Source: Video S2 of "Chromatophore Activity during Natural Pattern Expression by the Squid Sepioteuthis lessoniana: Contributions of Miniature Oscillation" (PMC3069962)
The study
Squid change body pattern by expanding and retracting chromatophores, each a central pigment-containing cell surrounded by radial muscles under control of motor neurons in the brain. The authors film semi-intact adult squid, pinned but recovered from anaesthesia and spontaneously displaying patterns, and measure the size of individual black chromatophores over time.

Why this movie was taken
It is one of the example recordings ("MDM 2") of the mottled dorsal mantle pattern, a camouflage pattern with dark "feature" areas on a pale "background". It is a single colour view of dorsal mantle skin through a stereomicroscope under cold light, with no added label; the colours are those of the skin. Only black chromatophores were measured. The field is 4.7×6.5 mm. Video was acquired at 30 frames per second; no clock or scale bar is visible in the two frames supplied. The stretch from 3.5 to 6.8 s after the clip begins was used for analysis.

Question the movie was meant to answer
How do individual chromatophores change in size over time while a natural pattern is displayed, and how does the behaviour of different chromatophores compare within and between feature and background areas?

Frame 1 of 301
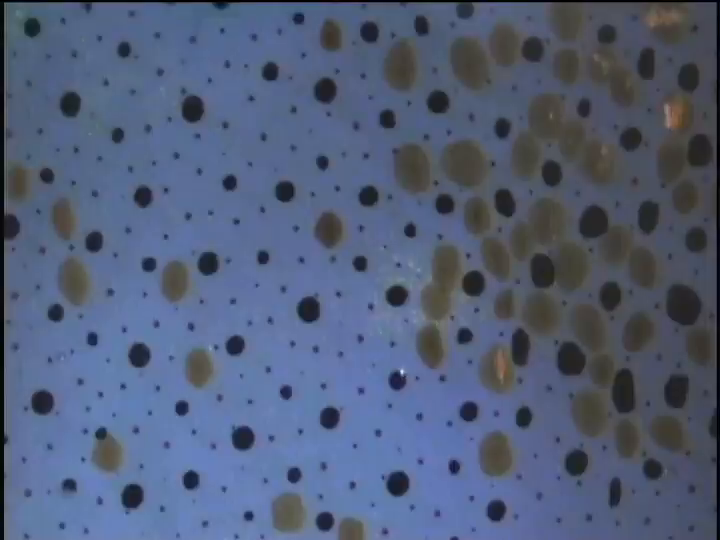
Squid skin makes its patterns with chromatophores, each a pigment cell holding an elastic sac, ringed by radial muscles that brain motor neurons drive directly. From other cephalopod work, muscle contraction stretches the sac into a wide disc within a fraction of a second, and elastic recoil shrinks it when the muscles relax. Disc size therefore reports motor drive only indirectly, because sac size and muscle mechanics also count. The experiment asks whether black chromatophores hold steady or fluctuate during a mottle, and whether neighbours in feature and background areas act together.

The skin already seems to be displaying a regional contrast. On one side, lighter-pigmented chromatophores are crowded and broadly expanded, and many black ones among them are large, some drawn into ovals, as if pulled unevenly by their muscles. This is probably part of a dark feature. Across the rest, the black cells are mostly smaller, round and well separated, leaving pale skin exposed, as expected of background. Only scattered light-pigmented cells are expanded there. The many tiny dots between them are probably retracted or young chromatophores. One frame cannot separate active expansion from inherent differences in cell size; changes over time will test that.

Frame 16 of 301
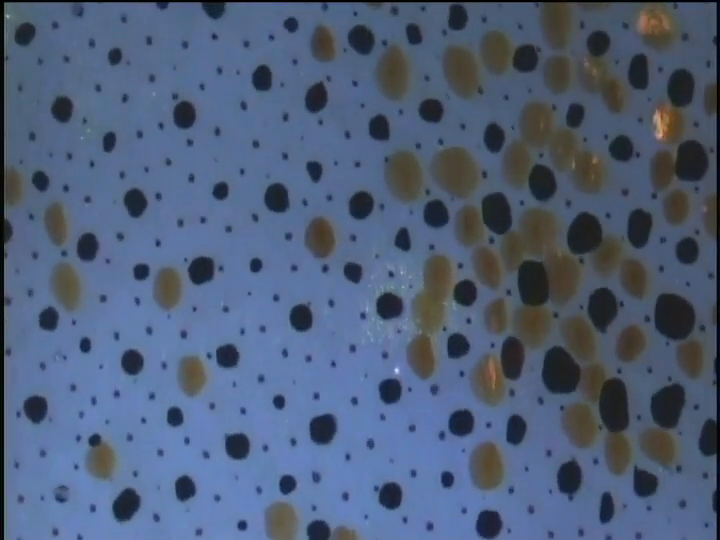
Motor drive reaches the black chromatophores in two steps: first a few cells of the feature area, then a near-synchronous volley across the skin. Within about 0.2 s two black cells among the crowded light-pigmented ones widen by half or more, and a few others follow by 0.4 s, while the background holds its size. The early recruits do not act as one; some narrow again before the volley. This supports active expansion over fixed differences in cell size, and the stagger probably reflects different motor-unit timing or thresholds.

In the last 0.1 s many cells in both areas swell together. Selected background cells grow 1.5- to 2-fold in area, about as much in proportion as many feature cells, but from a smaller size, so the feature still looks darker. Some once-round outlines become angular or teardrop-shaped, as if only some of their radial muscles were pulling harder. Other background cells beside them stay round and nearly unchanged, so the drive is selective from the start.

The light-pigmented cells do not join in; most hold their size and a few look slightly narrower, though their colour shift is probably camera adjustment. Colour classes can have separate motor control in other cephalopods, which would explain this.

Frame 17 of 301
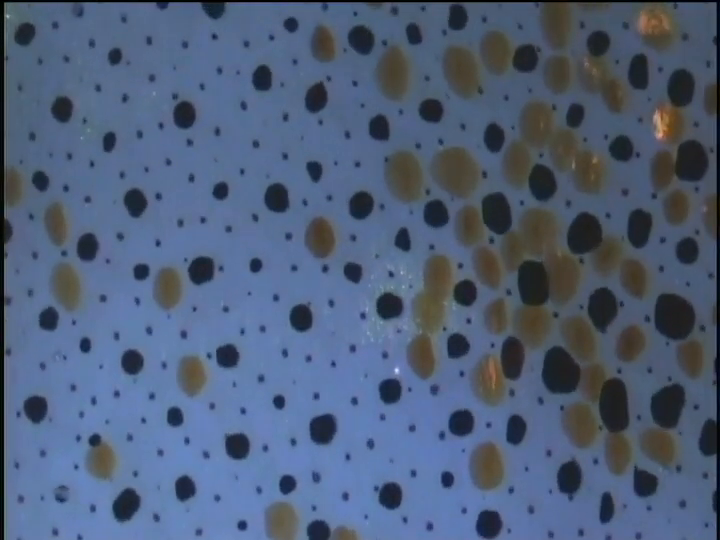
The skin's state is simply carried over here, because this frame stores the previous image a second time. Every black chromatophore, stretched or angular, appears with the same outline, and so does every light-pigmented cell, but nothing new was sampled. The frame therefore cannot show whether the radial muscles are holding tension, still shortening or beginning to relax.

The last real view is of a volley in progress, with many black cells newly widened and the feature–background contrast intact. Whether that expansion has reached a plateau is still open. Repeated images also limit timing: an apparent hold of one frame should not be read as muscle tension, and events can be placed only to within roughly 0.05–0.07 s.

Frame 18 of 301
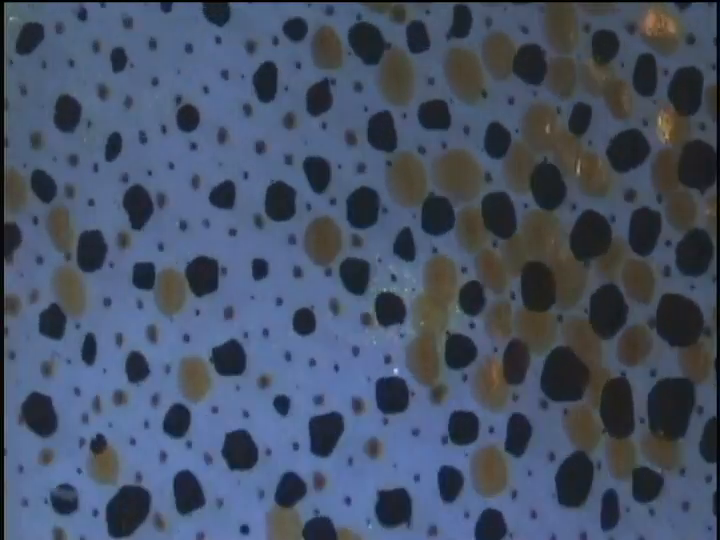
A burst of motor drive now reaches the background as well as the feature area, completing the volley that had begun earlier. Many background black chromatophores reach two to five times their resting area, and their round outlines turn polygonal, with corners probably marking where strongly contracting radial muscles pull on the sac. The cell below the small, squarish black cell at the feature's edge is drawn into a blunt corner on one side. Recruitment is selective: a few black cells hold their size beside neighbours that expand sharply, which suggests separate motor units or thresholds rather than whole-skin stretch. In the feature area most black cells also grow, but the largest grow proportionally less, perhaps because they are nearer their mechanical limit.

Scattered tiny dots open into small brownish discs, so some were retracted lighter-pigmented chromatophores. Several already open light cells widen too, some by about a quarter to a half, while others hold. The lighter class is therefore partly recruited, and the feature–background contrast weakens for the moment.

The step looks abrupt partly because the preceding frame was a repeat, and a frame may be missing here, so the true speed of expansion is uncertain.

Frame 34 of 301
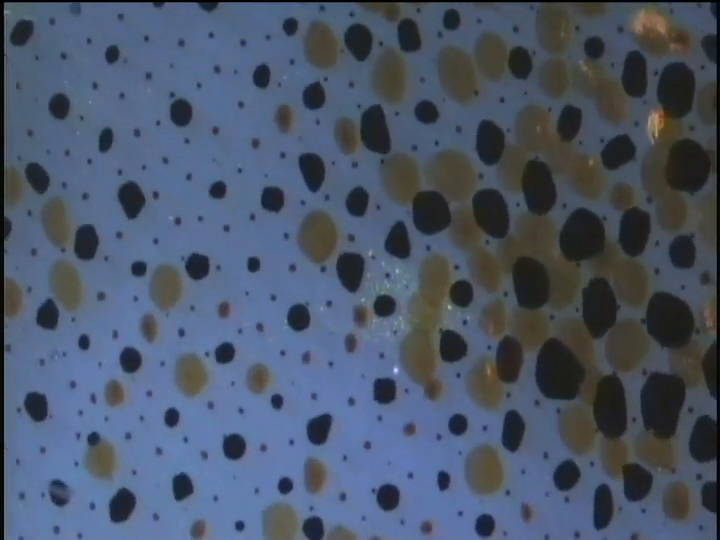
The burst of motor drive to the background ends, and smaller pulses follow it. Most background black chromatophores lose much of their extra area within about 0.25 s and round up, as expected when radial muscles relax and the elastic sac recoils. Some, including the cell below the squarish edge cell, then widen again about 0.35 s after the burst, relax, and widen once more about 0.15 s later, so the drive has become repetitive rather than simply stopping. The other background cells stay round and quiet through both pulses, which again points to selective innervation.

Much of the feature keeps its drive, so the mottle's contrast returns. Several edge cells beside the pale skin hold or widen further, whereas the squarish cell loses about half its area and others within the feature also shrink. The area is therefore not a single unit; sustained firing to selected motor units would explain this.

The lighter classes follow their own timing. Several large light cells go on widening while the black cells recoil, and small brownish ones open late, some closing again within a few tenths of a second. This favours separate motor control of the colour classes.

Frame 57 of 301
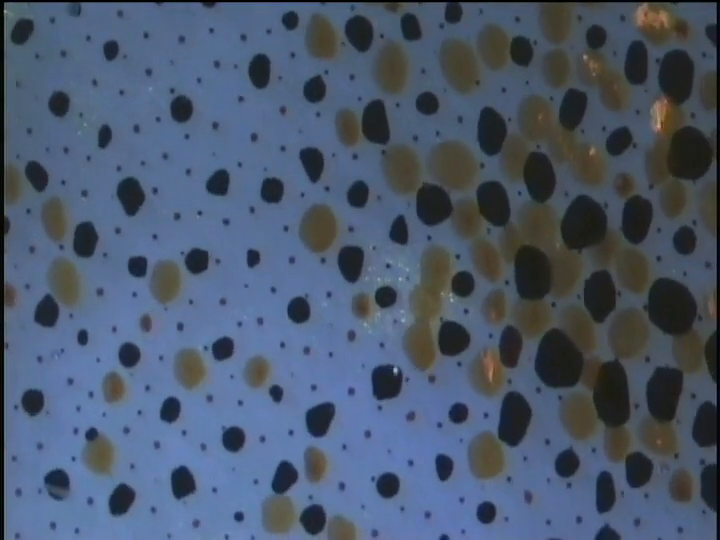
Motor drive now arrives in repeated pulses, first in the feature's edge and then across both areas. At about 1.3–1.5 s several edge cells widen while most background black chromatophores stay small. About 0.3 s later, background and edge cells widen together, shrink, and widen again roughly a quarter-second after that, turning polygonal when large and rounder between peaks. Shared timing suggests common phasic input, so the earlier background burst and its smaller successors belong to a continuing series.

The edge is not yet held open. One elongated black cell at the feature's lower edge doubles its area within about 0.2 s, falls back almost to its start, and repeats this twice. The nearby squarish cell behaves alike, more than doubling and twice returning close to its starting size. Both therefore seem to be driven mainly by pulses, with little sustained tension so far. Large cells deeper in the feature also pulse but stay large, while some smaller feature cells shrink, so drive is being redistributed rather than raised everywhere.

Many small brownish chromatophores close to dots, though some stay open, and several large light cells narrow gradually. Neither shows the black cells' sharp pulses, which again argues that the colour classes are driven separately.

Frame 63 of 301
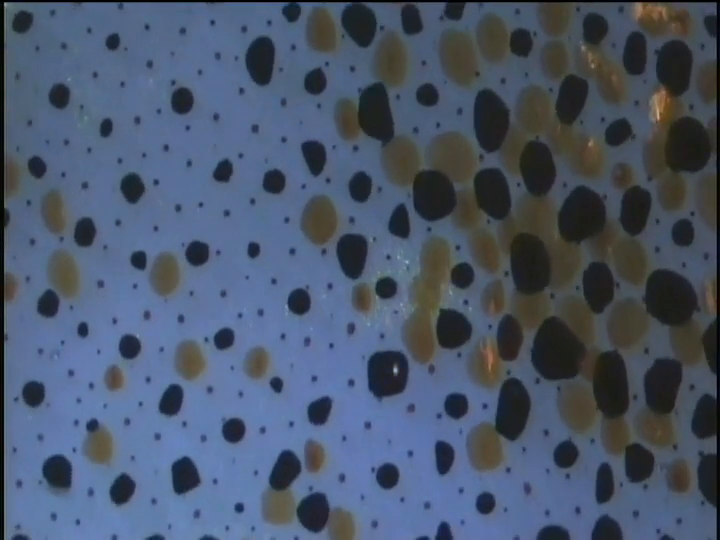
Motor drive rises in a set of black chromatophores along the feature's edge while the background is between pulses, sharpening the mottle. Several edge cells, including the squarish one, widen together, mostly in about 0.1 s, then hold nearly steady; the squarish cell almost doubles its area. Their close timing suggests a shared motor volley. It keeps flat sides and corners, as if radial muscles were pulling all round it, and it no longer falls back as it did after its earlier pulses, so sustained tension may be starting.

During the first 0.1 s many background black cells shrink and round up, including one between the squarish cell and a growing oval pair lower down. Opposite changes so close together exclude general skin stretch and suggest interleaved motor units. In the last frames those same background cells begin to widen again, so their drive was only between pulses and had not faded away. The oval pair's growth also shows that recruitment does not follow a simple feature–background boundary.

Large black cells deeper in the feature change little. The large light cells mostly hold, so the black-cell volley does not visibly recruit them.

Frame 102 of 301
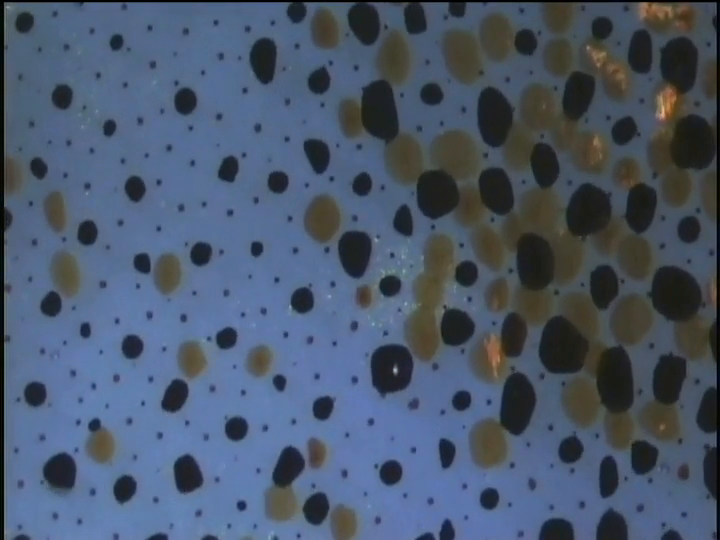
Motor drive to the background keeps pulsing: about five volleys arrive in 1.3 s, spaced roughly 0.1–0.4 s apart. The oval black chromatophore, the trapezoidal cell and the lower oval pair double or nearly double in the first 0.2 s, then swell and shrink with most later volleys. The oval nearly regains its peak about 1.2 s in, before falling close to its starting size at the end, which is a trough between pulses. The cell below the squarish cell and several distant cells keep the same timing, although they lie millimetres apart, so these units probably share phasic input. Round cells right beside them barely change throughout.

Other units join only some volleys. A few very small background cells open during the first pulses and then fade over several tenths of a second. One small cell that missed them is drawn into a narrow ellipse about 0.9 s in, then rounds up within about 0.2 s. A core set thus answers nearly every volley, with extra units added now and then.

The squarish edge cell fluctuates but stays far wider than before, consistent with sustained drive under the pulses. The largest feature cells also stay wide. One small brownish background cell stays open through the first pulses, then closes within about 0.1–0.2 s, on its own schedule.

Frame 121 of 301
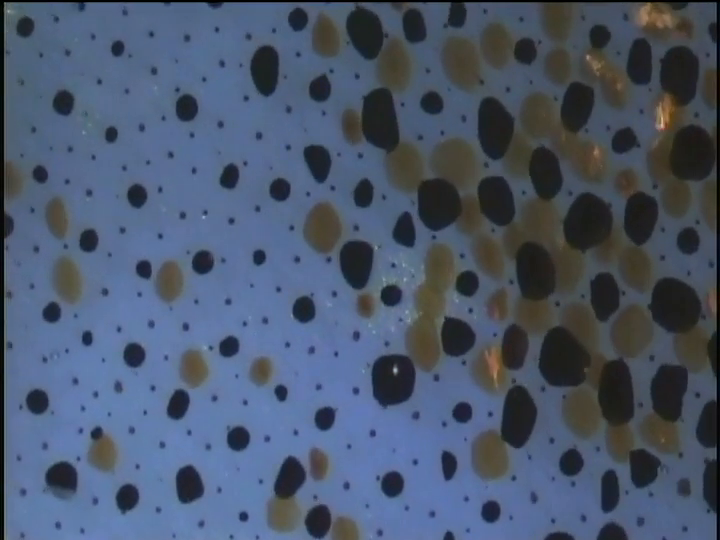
The core background motor units fire twice in quick succession and then fall quiet. The oval black chromatophore, the trapezoidal cell below it and a smaller neighbour all expand within 0.1 s, shrink partly over the next 0.1 s, expand again about 0.2 s after the first peak, then dwindle over roughly 0.3 s. The smaller neighbour grows a similar corner at both peaks, so the same few radial muscles were probably recruited twice. Round cells beside them barely respond to either pulse, again pointing to selective innervation.

The feature follows this rhythm only in part. Several black cells along the upper border widen at both peaks and some widen again afterwards, when the background is quiet, so the border probably receives shared pulses plus input of its own. The squarish edge cell and several large cells fluctuate but stay wide, consistent with sustained drive, so the mottle's contrast ends sharper.

Two small brownish chromatophores narrow during the black pulses, then widen as the black cells shrink from the second peak. Separate motor timing is likely, though easing of local skin tension could contribute.

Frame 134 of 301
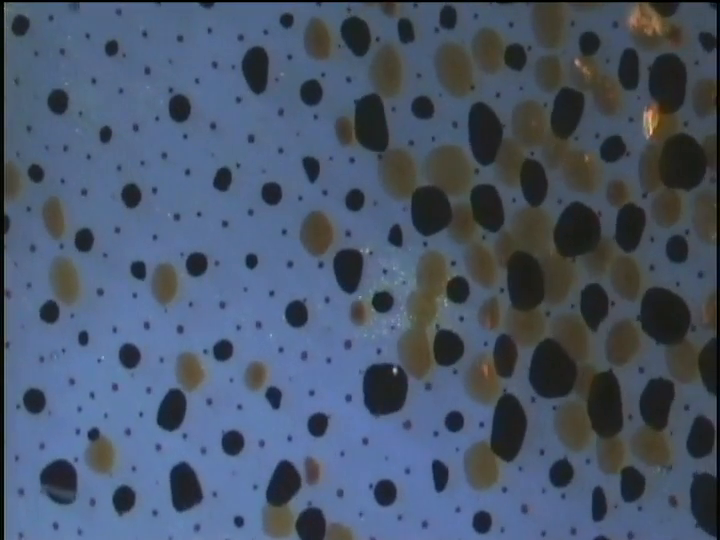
Another pair of motor pulses reaches the background, the second weaker and narrower, while a different set of units along the feature's border loses drive. Within about 0.2 s the oval and trapezoidal black chromatophores widen again, together with several round cells farther from the feature that become polygonal. The round cells shrink back within about 0.15 s. The oval and trapezoidal cells relax only partly, then grow again by the end without them, so the two pulses probably recruit overlapping sets of motor units, and the quiet after the last pair was brief. The fast return also shows that recoil can take less than the 0.3 s seen earlier, so those slower declines were probably set by tapering firing.

Several black cells along the upper border shrink, mainly after the first pulse, and some become rounder. The squarish edge cell and the largest feature cells stay wide, consistent with sustained drive. The mottle's boundary is therefore redrawn unit by unit.

In the last 0.1 s small light-pigmented chromatophores lose drive as well: the one beside the lower oval pair closes to about half its area and others near the border narrow, while most large light cells shrink only slightly.

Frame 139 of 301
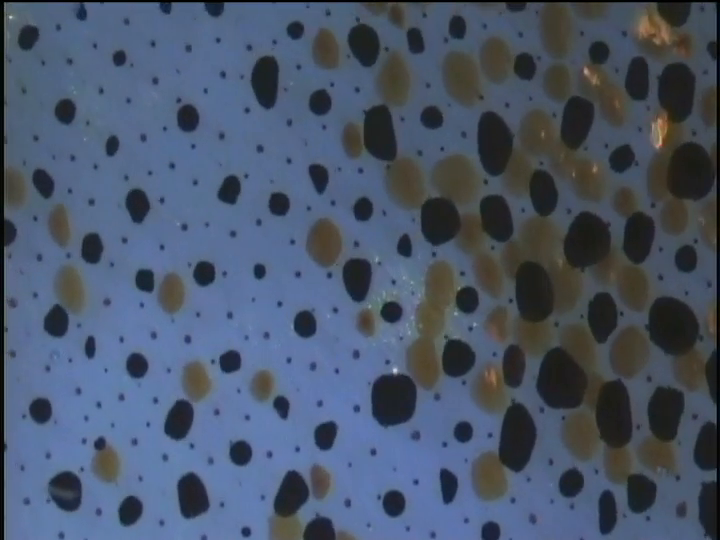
A motor volley reaches the core background units together, then starts to fade. The small, round background cells barely change for the first 33 ms, expand over about 0.1 s, and begin shrinking by the end. The oval and trapezoidal black chromatophores dip slightly, then widen and narrow on the same schedule, the oval growing by about half before it falls back. Their earlier weak swelling therefore gave way to a common volley, so these cells probably share this input. One very small cell peaks about 0.1 s earlier, when the others are still small, so a few units fire apart.

Shape suggests which muscles are pulling. One round cell below the squarish edge cell is drawn out toward one side into a blunt corner, and others farther from the feature become diamond-shaped or squarer, so only part of each radial-muscle ring is probably strongly active. Round neighbours stay round.

The squarish cell and most large feature cells hold, consistent with sustained drive. A small brownish chromatophore beside the lower oval pair widens gradually throughout, without the black cells' rapid peak, again suggesting separate control. The sheet's uniform drift cannot produce these unequal changes.

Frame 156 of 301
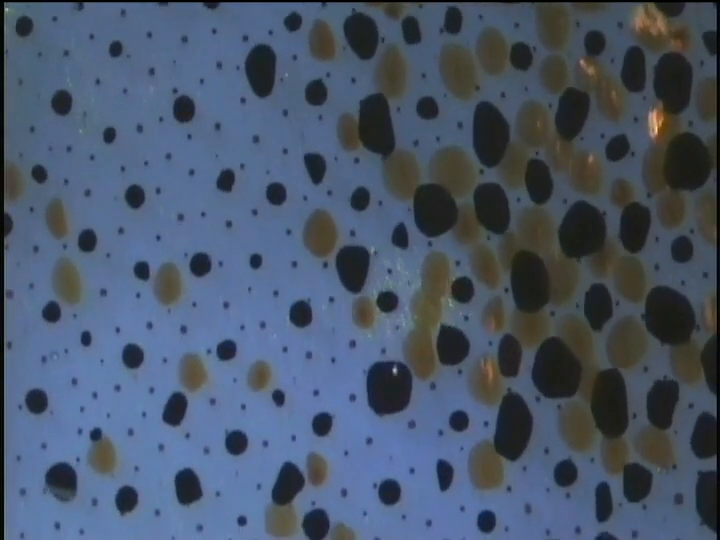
Another motor pulse reaches the background black chromatophores, then their drive drops while part of the feature's edge is re-excited. After a brief relaxation, many background cells start to widen again about 0.2 s in, peaking about a third of a second after the previous peak. The cell below the squarish edge cell is again drawn out into a blunt corner, so the same few radial muscles were probably recruited as before. Over the next 0.3 s it recoils and rounds up, and the oval and trapezoidal cells end clearly smaller.

The squarish cell dips, widens and narrows along with this pulse without ever losing its stretched shape, which fits phasic input added to sustained tension. In the last 0.1 s it and a few upper border cells, including the tapered one, widen again while the background stays small. The two groups therefore probably share some volleys but not others, and the contrast sharpens.

A small brownish chromatophore below the tapered cell, already partly open, widens by the black-cell peak and stays open as they recoil. Shared onset is possible, but its maintenance is separate.

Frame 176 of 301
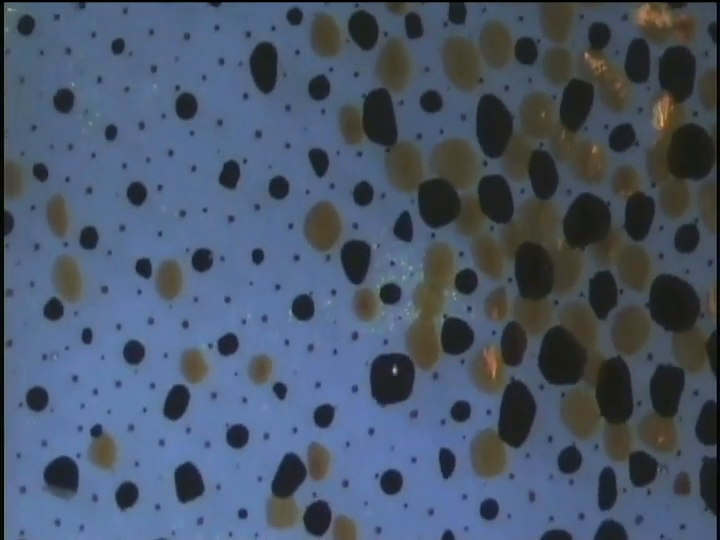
Two more motor volleys reach the background black chromatophores, about a third of a second apart, so their small size at the last note was only a gap between pulses. Round cells turn polygonal within 0.1 s, recoil over the next 0.2 s, widen again and are mostly small once more by the end. The cell below the squarish edge cell forms its blunt corner at both peaks and rounds up between them, strengthening the case that the same few radial muscles are recruited each time.

The squarish cell narrows between volleys and widens with the second, but reaches its peak about 0.2 s later, when the background has already recoiled, before narrowing again. Several upper border cells peak with it. That late rise probably reflects a separate volley to edge units on top of sustained tension; a lag in a stretched sac is less likely, since the squarish cell had already begun to respond on time. Most large feature cells hold, so the contrast weakens at each volley and then returns.

One small brownish chromatophore low in the feature opens late, as the background black cells recoil, again suggesting separate timing.

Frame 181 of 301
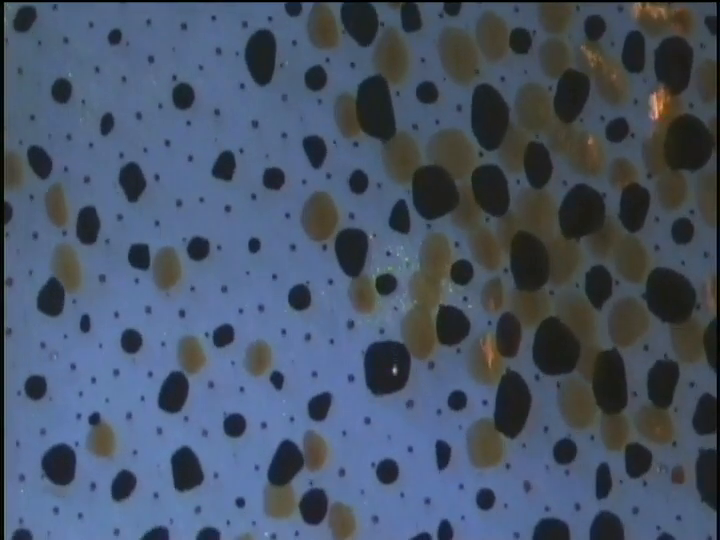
A new motor volley reaches selected background units, strongest in a group of black chromatophores far from the feature. Over about 0.15 s these cells, nearly round at the start, stretch into ovals, a square and an angular polygon, and are still wide at the end. Round neighbours among them barely change, so the drive is again selective.

The cell below the squarish edge cell draws out its usual blunt corner within about 0.1 s, then starts to narrow while the distant group is still widening. The volley is therefore not perfectly synchronous; motor units probably fire slightly apart, or for different durations. The oval and trapezoidal cells, never fully relaxed, widen as well.

The squarish cell and several border black cells also widen a little, this time alongside the background, suggesting partly shared input on top of sustained tension. Its earlier 0.2 s lag is thus not a fixed delay. The large light cells hold steady, so recruitment remains largely confined to the black class.

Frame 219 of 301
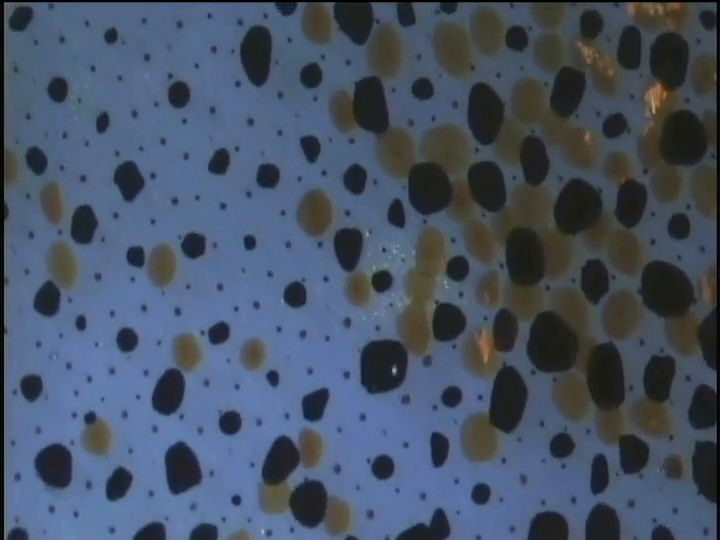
Motor drive to the background comes in three further volleys, with gaps that lengthen from about 0.3 to nearly 0.6 s. The cell below the squarish edge cell draws out its blunt corner about 0.3 s in, again at 0.7 s, and once more at the end, rounding up fully in between. The same radial muscles are probably recruited each time, at somewhat varying strength. Cells of the distant group turn angular at the same three times.

The oval and trapezoidal cells join all three volleys, shrinking only partly between them, so they seem to combine the shared pulses with sustained tension. The lower cell of the oval pair departs from this: it starts to widen about 0.1–0.2 s before the last volley and peaks slightly ahead of the others. The squarish cell also swells just before that volley, so edge units and a few background cells probably receive an input that the rest do not.

The squarish cell and most large feature cells stay stretched throughout, consistent with sustained drive. A small brownish chromatophore low in the feature ends wider. Several large light cells narrow by about a tenth before the last volley and recover, without marking the earlier pulses.

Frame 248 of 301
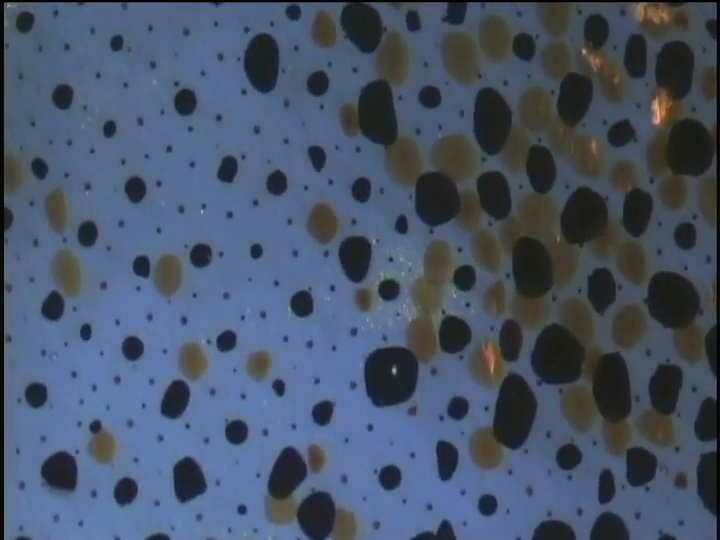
Motor drive to the background pulses twice more and then pauses while the feature's edge is re-excited, and this time light-pigmented chromatophores close as well. The cell below the squarish edge cell recoils, redraws its blunt corner about 0.35 s in, rounds up, forms a corner of similar size at about 0.7 s, and rounds up again by the end. The distant group follows the same two pulses. The lower oval pair narrows after the second one but widens strongly in the last 0.1 s, with the edge cells rather than the background, so its input is mixed.

The squarish cell peaks slightly after the first corner, narrows, then widens strongly in the last 0.1 s, when the background is small. Some upper border cells also end larger, again fitting edge units that fire on their own schedule.

In the last 0.2 s, light cells beside the tapered cell and the upper cell of the lower pair lose a third or more of their area, although the black cells beside them are wide. Several of the larger light cells shrink too, by about a fifth to a third, while others hold. They probably lost motor drive of their own; local skin tension, or crowding by the re-expanding black cells, is less likely.

